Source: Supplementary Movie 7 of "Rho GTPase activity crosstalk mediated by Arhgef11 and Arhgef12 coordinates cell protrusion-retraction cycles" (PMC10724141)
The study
The authors perturb and measure the activity of the small GTPases Rho, Rac and Cdc42 in living mammalian cells, and study regulators of these GTPases in relation to local cell edge movements and cell migration.

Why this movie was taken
It follows one candidate regulator, Arhgef12 (also called LARG), a Rho-activating GEF of the Lbc family. A cultured human A431 cell, spontaneously migrating with no drug or light activation described, expresses mCherry-Arhgef12 (green) and a cytosolic volume marker, mCitrine (magenta), which shows the cell attachment area; overlap of the two looks pale or white. Imaging is by TIRF, so only fluorescence close to the glass is seen. Single merged panel. Stated frame rate 6 per min (10 s apart); the printed clock (min:s) runs from 00:00 to 29:50. The file has 152 frames, fewer than expected for that rate and duration, so rely on the clock. No scale bar is visible in the frames supplied.

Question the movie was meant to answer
Where is Arhgef12 found near the cell's lower surface, and does its distribution change over time in relation to movements of the cell edge?

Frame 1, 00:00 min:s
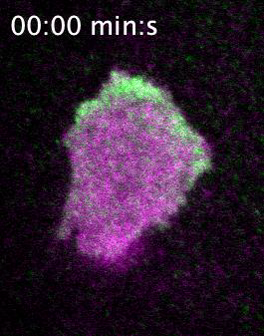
This A431 carcinoma cell is already polarised in its Arhgef12, holding the GEF along one broad margin and much less of it elsewhere on its lower surface. Arhgef12 loads Rho with GTP through its DH-PH module; from other work, Gα12/13 binding to its RGS-like domain stimulates it, and its PH domain can bind active Rho, a possible positive feedback. Active Rho drives ROCK and myosin II contraction, but also formin-dependent actin assembly, so a Rho activator could serve either retraction or protrusion. The movie asks which edge movements Arhgef12 accompanies, and whether it moves when they change.

mCherry-Arhgef12 stands out over the cytosolic mCitrine in a discontinuous peripheral band, strongest at the crown of the broad margin, with smaller patches on one shoulder and at a side corner. Because the volume marker is not similarly raised there, extra cytoplasm or closer contact with the glass cannot easily explain the band; Arhgef12 is probably held at the membrane or cortex. The central underside and the opposite, narrower end are dominated by mCitrine, and the hazy border of that end suggests cell body lifted slightly off the glass. The broad margin could be a lamellipodial front, but one frame cannot show whether it is advancing or withdrawing.

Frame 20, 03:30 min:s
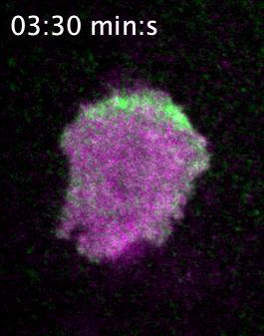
The cell pulls back the crown of its Arhgef12-rich margin, so this margin is retracting here and is not the advancing lamellipodial front I considered earlier. Arhgef12 first consolidates into a nearly continuous band across the crown and shoulders by about 01:00-01:40, although the noisier first frame makes the size of that rise uncertain. The crown withdraws most clearly after the first minute, rounding into a smooth arc. Short spikes left at its edge are probably retraction fibres, and faint mCitrine haze beyond it suggests membrane peeling off the glass.

Because Arhgef12 is already enriched before most of the withdrawal, it could help drive it, probably through Rho, ROCK and myosin II, though neither Rho activity nor contraction is reported here. By 03:30 the band has weakened and split into a small crown patch and a stronger shoulder patch, so its membrane or cortical association is dynamic. Meanwhile a low-Arhgef12 lobe on the opposite flank extends slightly, too little to call a reversal of polarity.

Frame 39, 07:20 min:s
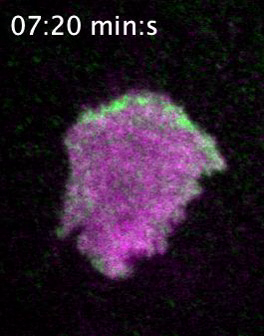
The cell now extends its low-Arhgef12 end while its Arhgef12-rich crown slows, so the narrow end is becoming the better candidate front. It changes little until about 05:20, then pushes out a lobe, fastest after 06:10. Rac- or Cdc42-driven actin assembly probably powers this, though contraction elsewhere could help by pressure; neither is measured.

The crown regains a nearly continuous Arhgef12 band by 04:10, so the weakening I noted at 03:30 was brief. Yet it withdraws at less than half its earlier pace. Arhgef12 enrichment therefore does not set retraction speed by itself; adhesions may be resisting contraction.

The side corner complicates the picture. It extends mainly between about 04:20 and 05:30, and in the same period Arhgef12 gathers in a spot at its tip, visible by about 04:40 and strongest near 05:40 as extension slows. The spot then spreads into a thinner band by 07:20 while the corner still creeps outward. Recruitment overlaps protrusion here, so Arhgef12 may help build the tip, help to halt it, or simply be drawn in by membrane or cortical changes there.

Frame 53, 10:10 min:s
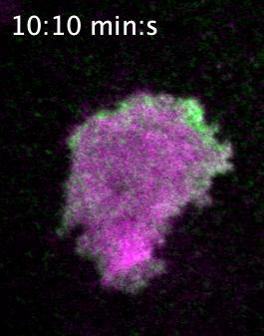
The cell redistributes Arhgef12 within its broad margin, losing it from the crown and concentrating it on the shoulder next to the side corner. That shoulder advances steadily through the interval while its Arhgef12 patch brightens and broadens, and it does not slow when the patch is strongest; its upper end bulges most. Strong Arhgef12 therefore does not always mean retraction, and a Rho-based brake on protrusion finds no support here. Rho-driven formin activity could assist the advance, or Arhgef12 may simply bind the new membrane or cortex. The side corner also keeps extending and splits into short spikes that carry moderate Arhgef12.

The flank just below the corner fills in, carries a transient Arhgef12 band, then loses most of it by 10:10 without clear withdrawal. The opposite shoulder retreats modestly as its band fragments.

The narrow end lengthens until about 09:00, then its lobe spreads sideways, still low in Arhgef12. mCitrine brightens just behind it, probably because cell body settles closer to the glass. The neighbouring flank draws inward with little Arhgef12, so tension transmitted from elsewhere or another Rho activator may be pulling it.

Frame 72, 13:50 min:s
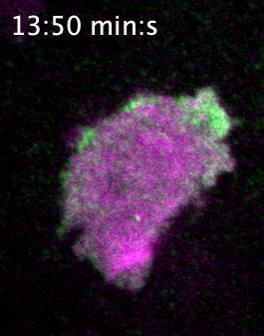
The cell pushes out its Arhgef12-rich shoulder as a blunt lobe, so the GEF accompanies sustained protrusion here. Arhgef12 fills the lobe by about 11:20-12:10, then thins in its interior after 13:00, leaving a strong outer edge by 13:50. The newest, uppermost tip carries less Arhgef12, so another actin-assembly pathway probably drives that part. Rho-formin activity could assist elsewhere, or Arhgef12 may simply bind new membrane or cortex. Thinness alone is unlikely to explain the signal, because the neighbouring side corner, probably also thin, is not similarly enriched.

The flank below the corner, which had just filled in, now withdraws, mostly after about 12:30, and leaves a short spike. Its transient Arhgef12 band had largely gone beforehand, so the GEF is not needed at high level while that edge retreats.

The opposite shoulder and the edge leading to the crown also withdraw, leaving faint mCitrine haze outside. Arhgef12 patches regather there from about 12:40, after retreat has begun, so here they may reinforce contraction rather than start it.

The narrow end stalls and resorbs its sideways lobe by about 12:10 without marked Arhgef12, making it a less convincing front than I suggested.

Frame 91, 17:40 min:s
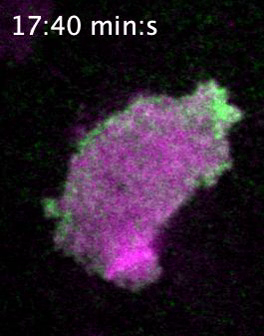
The cell extends its Arhgef12-rich shoulder lobe into two blunt points, mostly before about 15:10, then holds them nearly still. Arhgef12 enters both points while they grow: it is in the side point by about 14:20, and it fills much of the upper one by about 15:50. Along the lobe's edge it then thins as extension ends, and rises again from about 16:50, condensing into a dense patch between the points and in the side one by 17:40, while the extreme upper tip is paler. The GEF therefore accompanies the extension and then gathers a second time on a stationary edge. The second rise could stabilise the lobe or load it with Rho-driven tension; neither is measured. The side corner gains a thin band as its tip stalls or retreats very slightly.

The opposite shoulder gathers its fragments into a thin, continuous Arhgef12 band as it smooths, while the flank below it draws inward slightly. Further down, the cell fills the notch beside the narrow end and puts out a small knob by 16:30, which becomes Arhgef12-rich only later; it could be a bleb or small protrusion. The narrow end spreads sideways again with little Arhgef12, but its tip does not advance.

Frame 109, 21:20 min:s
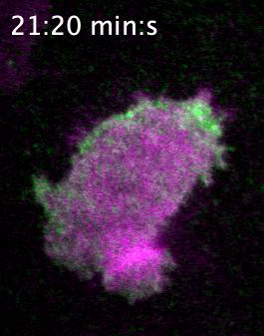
The cell now withdraws the shoulder lobe where it had concentrated Arhgef12, while its low-Arhgef12 end advances again. Arhgef12 peaks in the lobe near 18:20; both points begin to shrink at about 18:00 and keep shrinking, leaving mCitrine-rich remnants outside the GEF patch, which itself thins by 21:20. Arhgef12 thus gathers on the stationary lobe before retraction and is spent as retraction proceeds, so late recruitment may raise Rho-ROCK-myosin tension until adhesions yield. In other cells, high active RhoA also precedes edge retraction [PMC8942371]. The stall at 17:40 may therefore have been a transition to retraction rather than stabilisation.

The side corner also pulls back, leaving spikes, some briefly Arhgef12-rich. The crown and opposite shoulder hardly move, yet Arhgef12 strengthens there into a longer patchy band, a build-up without matching withdrawal so far.

The small knob becomes a pointed extension as the flank below it spreads outward, making a transient bleb unlikely. Arhgef12 lines that point, so enrichment does not exclude protrusion. The narrow end lengthens and spreads, probably through Rac- or Cdc42-driven actin assembly, making it again a plausible front.

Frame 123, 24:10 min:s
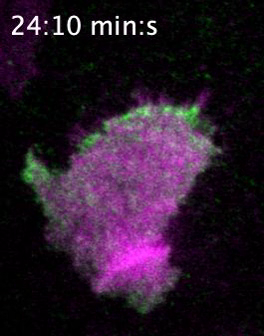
The cell keeps drawing in its Arhgef12-rich crown and shoulder while its narrow end creeps forward, which strengthens the reading of a contractile rear opposite a low-Arhgef12 front. The shoulder lobe collapses to a compact Arhgef12 patch, and a beaded band follows the crown inward. mCitrine-filled spikes remain outside it, probably retraction fibres held by adhesions that have not yet released. Because the GEF stays at the moving edge, it probably sustains Rho-driven tension there as well as preceding retraction.

The pointed extension on the far flank behaves differently: it lengthens mainly after 22:40 while Arhgef12 brightens and broadens in its tip. Late recruitment is therefore not a general rule; Rho-formin activity could assist this growth, or Arhgef12 may simply be captured there ahead of retraction.

Below that point, the flank that had spread withdraws with little Arhgef12, so transmitted tension or another Rho activator may pull it. The narrow end fills its adjoining notch, and its advancing tip carries only faint Arhgef12.

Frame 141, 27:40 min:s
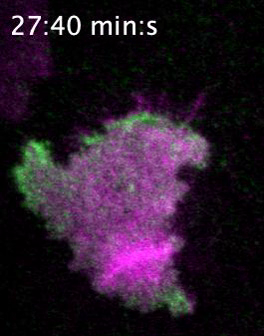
The cell now places Arhgef12 at both withdrawing and advancing margins, so the GEF cannot be read simply as a rear marker. The shoulder finishes collapsing: its compact patch dims by about 25:20-25:50 as the edge withdraws, leaving retraction fibres that hold mCitrine but almost no Arhgef12. Arhgef12 then concentrates at the slowly retreating crown, consistent with Rho-driven tension being sustained there.

The pointed extension on the far flank widens into a blunt lobe while Arhgef12 fills it and lines its outer edge. That weakens the pre-retraction capture I suggested at 24:10, though withdrawal could still follow. A neighbouring cell, with mCitrine but no detectable Arhgef12, is spreading toward this lobe and more than halves the gap, so an approaching contact may also influence it. The narrow end's old tip blunts; a new side point grows mainly after 25:50, when an Arhgef12 spot already marks its site. Early recruitment there could support Rho-formin assembly, but may only mark new cortex, and it makes "low-Arhgef12 front" too simple.

The side corner rounds into a hook that holds moderate Arhgef12, brightest near 25:30, while the flank beneath it draws inward with little, so other regulators or transmitted tension probably act on that flank.

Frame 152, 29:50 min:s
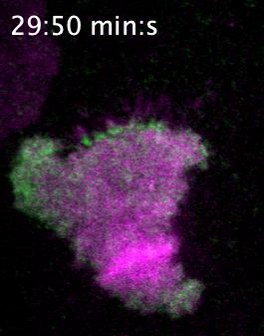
The cell withdraws its crown faster than at any time since the opening minutes while spreading two Arhgef12-containing lobes, so the movie ends with the GEF still at both kinds of margin. As the crown speeds up, its band weakens and breaks into beads along the edge. These beads show no consistent match to the mCitrine-filled retraction fibres outside, so they may be folds or clusters of cortex pulled in unevenly rather than adhesion sites. The speed-up follows several minutes of Arhgef12 at the crown, as a delayed build-up of Rho-driven tension would predict, though neither Rho nor tension is measured.

The far-flank lobe broadens slightly while its Arhgef12 rim becomes more diffuse, and by 29:50 the neighbouring cell has closed to within a narrow gap of it. The narrow end's side point swells into a rounded lobe as its compact Arhgef12 spot spreads and fades, clearly by 29:10. Continued growth therefore does not need rising local enrichment; another actin-assembly pathway probably contributes, and the withdrawal I left open at the far-flank lobe has not begun.

Overall, Arhgef12 moves between edge regions over minutes. It most persistently marks the crown, but it also enters protrusions, so its location alone cannot establish Rho activity or tell which way an edge is moving at that moment.

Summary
Arhgef12 activates Rho, which from other work can drive both myosin contraction and formin-dependent actin assembly. This A431 cell keeps the GEF in shifting peripheral patches while its body moves slowly toward the initially low-Arhgef12 narrow end. At 00:00 Arhgef12 already lines the crown, which withdraws clearly by 03:30, then slows to less than half that pace by 07:20 despite a restored band. The adjacent shoulder advances from about 07:20 and grows into a lobe by 15:10; Arhgef12 fills it as it grows, thins, condenses again by 17:40, and the lobe retracts from about 18:00, collapsing by 27:40. Meanwhile Arhgef12 strengthens on a nearly still crown (17:40-21:20), which later withdraws, fastest after 27:40, and the narrow end advances in fits. From 22:40 an Arhgef12-rich point on the far flank lengthens, then widens into a lobe still present at 29:50, when a neighbouring cell has nearly reached it. Arhgef12 therefore probably prepares or sustains rear tension, but it also enters growing regions. Neither Rho activity nor contraction was measured, so cause remains open.

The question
This movie answers the question partly. It clearly shows Arhgef12 near the lower surface as patches and bands at the cell periphery, raised over the volume marker, and relocating within minutes (compare 00:00, 07:20, 17:40, 24:10 and 29:50). Its relation to edge movement is delayed rather than immediate. Around this cell, edge Arhgef12 does not correlate with edge velocity at the same moment (r near 0), but enriched edges tend to retract 4-8 minutes later (r about -0.2 to -0.3). The shoulder shows both sides of this: enrichment follows protrusion by about 3 minutes (r about 0.5) and precedes its collapse. The paper's sensor movies, measured the same way in other cells, track movement more directly: Rac activity goes with protrusion (r about 0.5) and Rho activity with retraction (r about -0.5). Exceptions remain: the far-flank lobe stays enriched without retracting (24:10-29:50), and some flanks retract with little Arhgef12. One cell cannot establish a general rule or causation.

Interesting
First, Arhgef12 stops at the retreating crown and is almost absent from the mCitrine-filled retraction fibres beyond it (24:10-29:50), whereas the Rho sensor lines such fibres in another cell of the same study. Other GEFs, or active Rho left behind, may account for that. Confidence is moderate in the absence, low in the cause. Imaging Arhgef12, a membrane marker and a Rho sensor in one cell would test this.

Second, the shoulder lobe retracts after Arhgef12 condenses, whereas the enriched far-flank lobe persists beside an approaching neighbour. Local adhesion, competing Rac activity or the coming contact may decide the outcome. Confidence is moderate in the contrast, low in the mechanism. Rho and Rac biosensors in many cells, with local Arhgef12 recruitment and ROCK or formin inhibition, could separate these.

Third, a bright mCitrine ridge persists behind the narrow end (about 10:10-29:50) without matching Arhgef12, and it stays almost fixed on the glass while the tip advances. Cell body may be pressed closer to the glass there; a similar ridge appears in the paper's Arhgef11 cell. Confidence is high that it is real, low about its cause. Nuclear and membrane markers, multi-angle TIRF and myosin inhibition would test it.

